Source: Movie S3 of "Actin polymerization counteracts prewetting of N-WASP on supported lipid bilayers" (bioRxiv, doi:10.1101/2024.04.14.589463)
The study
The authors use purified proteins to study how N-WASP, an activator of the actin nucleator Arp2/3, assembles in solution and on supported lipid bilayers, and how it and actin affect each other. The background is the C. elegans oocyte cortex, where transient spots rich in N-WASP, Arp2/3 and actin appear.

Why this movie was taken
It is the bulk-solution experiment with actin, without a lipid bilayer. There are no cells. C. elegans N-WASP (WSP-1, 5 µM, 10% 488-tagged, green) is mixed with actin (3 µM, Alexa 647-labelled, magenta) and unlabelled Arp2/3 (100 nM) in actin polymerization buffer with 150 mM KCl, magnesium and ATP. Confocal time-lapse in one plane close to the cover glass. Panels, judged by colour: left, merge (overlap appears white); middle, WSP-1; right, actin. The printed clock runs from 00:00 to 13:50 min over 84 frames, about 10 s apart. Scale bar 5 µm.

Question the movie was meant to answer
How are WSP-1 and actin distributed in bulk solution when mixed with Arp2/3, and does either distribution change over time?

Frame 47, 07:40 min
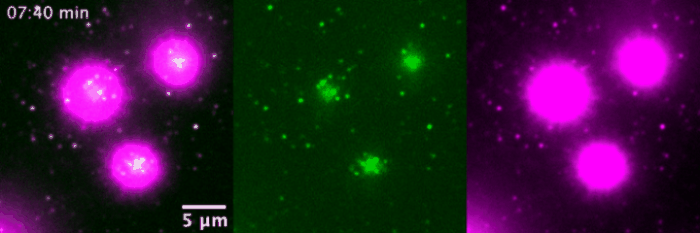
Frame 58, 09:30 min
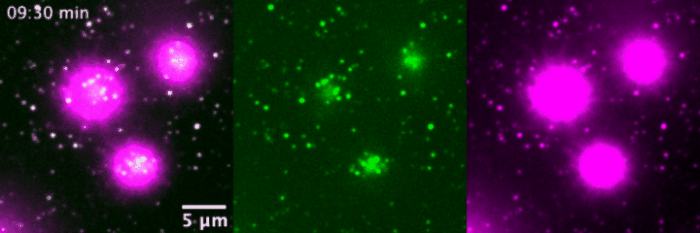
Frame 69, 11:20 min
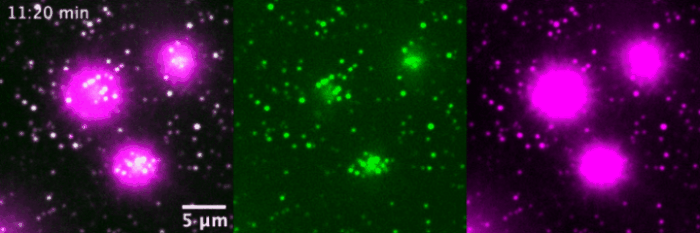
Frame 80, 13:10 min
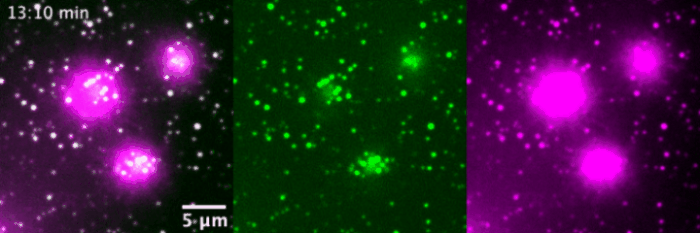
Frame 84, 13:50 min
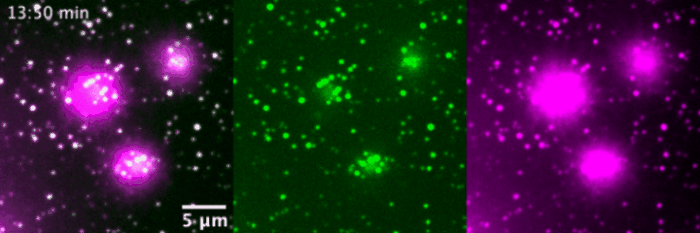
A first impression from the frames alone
WSP-1–actin puncta line up like beads on a string along straight tracks. Seen: at least two sets of small puncta lie on straight lines instead of being scattered. One set sits on a very faint actin line extending from the leading network (two or three dots, from about 09:00). The other is a diagonal row a few micrometres long, clearest in the WSP-1 channel after about 10:40. The dots keep their places and appear in both channels. Known: some condensate-forming proteins coat a cytoskeletal filament and then break into regularly spaced droplets. Inference: WSP-1 may wet actin filaments or bundles and bead up on them, so late filaments would template condensates, reversing the early order in which condensates built filaments. Chance alignment or scratches on the glass remain possible.

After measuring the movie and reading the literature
Droplet rows are no commoner than chance
In this one movie, late droplets of an actin-activating protein form rows no more often than randomly placed droplets would, and none of the three rows examined shows a continuous coat between its droplets.

Tests that would settle the question could not be run: pre-formed filaments, TIRF and unsaturated data. What could be tested went mostly against the idea.

The dots are real. In Movie S3, five form a diagonal row within 0.8 pixel of a line, in both channels, starting at about 07:10-07:50. A fainter row of three lies right of the leading network, and I add a third lower right. These dots move little, but not all dots keep their places: 20 of 50 sites with sudden brightening have a loss beside them.

The step from row to track is not supported. With some 130-200 dots in the field, tight rows are expected by chance. Chains of four or more number 17 against 13 expected in WSP-1, and 21 against 20 in actin, where planted rows were recovered. Brighter green subsets lean above the random mean, with a lowest uncorrected p of 0.06; a single genuine short row would escape this test. Movie S2, without actin, has similar rows, 29 against 38 expected. Spacing is irregular. In two of three rows a bridge between beads was fitted, and in 16 of 16 fits it was about 2 counts or less. Beside the middle row there is an actin spoke, but several fringe spokes are at least as strong. A filament too dim to see cannot be excluded.

One object looked more promising. At the upper-right edge of the leading network a WSP-1 dot has a tail about 0.7 um long with actin along it, which becomes a separate dot between 10:40 and 11:00. The middle gains and the far end loses signal. The total rises about 1.4-fold, like other dots (median 1.33), so no extra arrival is needed. A retracting liquid coat would fit. Yet single frames show a line, then a broad blur, then a thin line, then a spot, which suits a small dot moving near its neighbour and then becoming still. The cause is untested and the count is one.

The source figures for this experiment, Fig. 1e and Fig. S6, show scattered dots and plot radii; the text where read does not mention bead rows. The nearest opened paper is on TPX2 puncta along microtubules, followed by TPM4 condensates wetting actin. Nothing here is established as new: the rows are most probably chance, and the streak is a lead for a better experiment.

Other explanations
1. A coat on filaments that beads at the rows. For: tight diagonal, both channels. Against: no coat stage, no bridge, irregular spacing, row count at chance. About 0.07.
2. Dots on sparse sites along a filament too dim to see. For: a weak actin spoke leads to the middle row. Against: the spoke is unexceptional and rows are not in excess. About 0.1. A single filament is not excluded in this saturated display.
3. Scratch or patterned glass. For: fixed positions of row dots. Against: no excess of rows in S2 or S3. About 0.1.
4. Scan-line or compression artefact. Two rows are nearly horizontal; but dots persist and match between channels, and the diagonal is oblique. Below 0.03.
5. For the streak, a liquid coat on an actin spike retracting into a droplet. For: actin along the tail, middle gains while far end loses, no excess rise in total. Against: broad blur in frame 64 just before a thin line in 65; one event. About 0.2. The remaining 0.3: a swinging rod, fusion of small dots, or a dot arriving.

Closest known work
Nearest opened: PMC6959270 (passages): TPX2 with tubulin forms condensate-like puncta along microtubules, and asters. Same idea of a nucleator condensing on its own polymer; there the filament is seen, here it is not.
PMC11612400 (passages): TPM4 condensates described as wetting actin filaments under hyperosmotic stress. Same polymer, different protein.
PMC11648614 (passages): journal version of the source; no bead rows in the passages found.
PMC9477739 (abstract opening only): N-WASP/ARP2/3/F-actin condensates in C. elegans oocytes.
PMC4490368 (abstract opening only): Plateau-Rayleigh breakup on a fibre, non-biological.
Left as new: nothing established. If the coat reading of the one streak held, the new part would be WSP-1 as the wetting protein. Regular beading of TPX2 films on microtubules is recalled from memory; searches 24 and 39 did not return it, so it is a lead only.

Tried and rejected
First strip scan missed the close diagonal chain and counted image-edge dots; replaced. A check gave no output; rerun smaller. The actin peak at +8 degrees, radius 47-52 px, is the first dot of the middle row, not a filament. Raised line intensity along the diagonal from frame 38 comes from the dots. Rod-like WSP-1 in S4 is elongated in frame 1, when no actin structure is visible. The elongation search finds the streak but also 8-25 pairs of close dots per window, so it cannot count similar streaks. The jump search gives 20 sites with a neighbouring loss; I did not inspect the other 19 by eye. My first reading of the streak as a retracting coat was lowered after the frame-by-frame view.

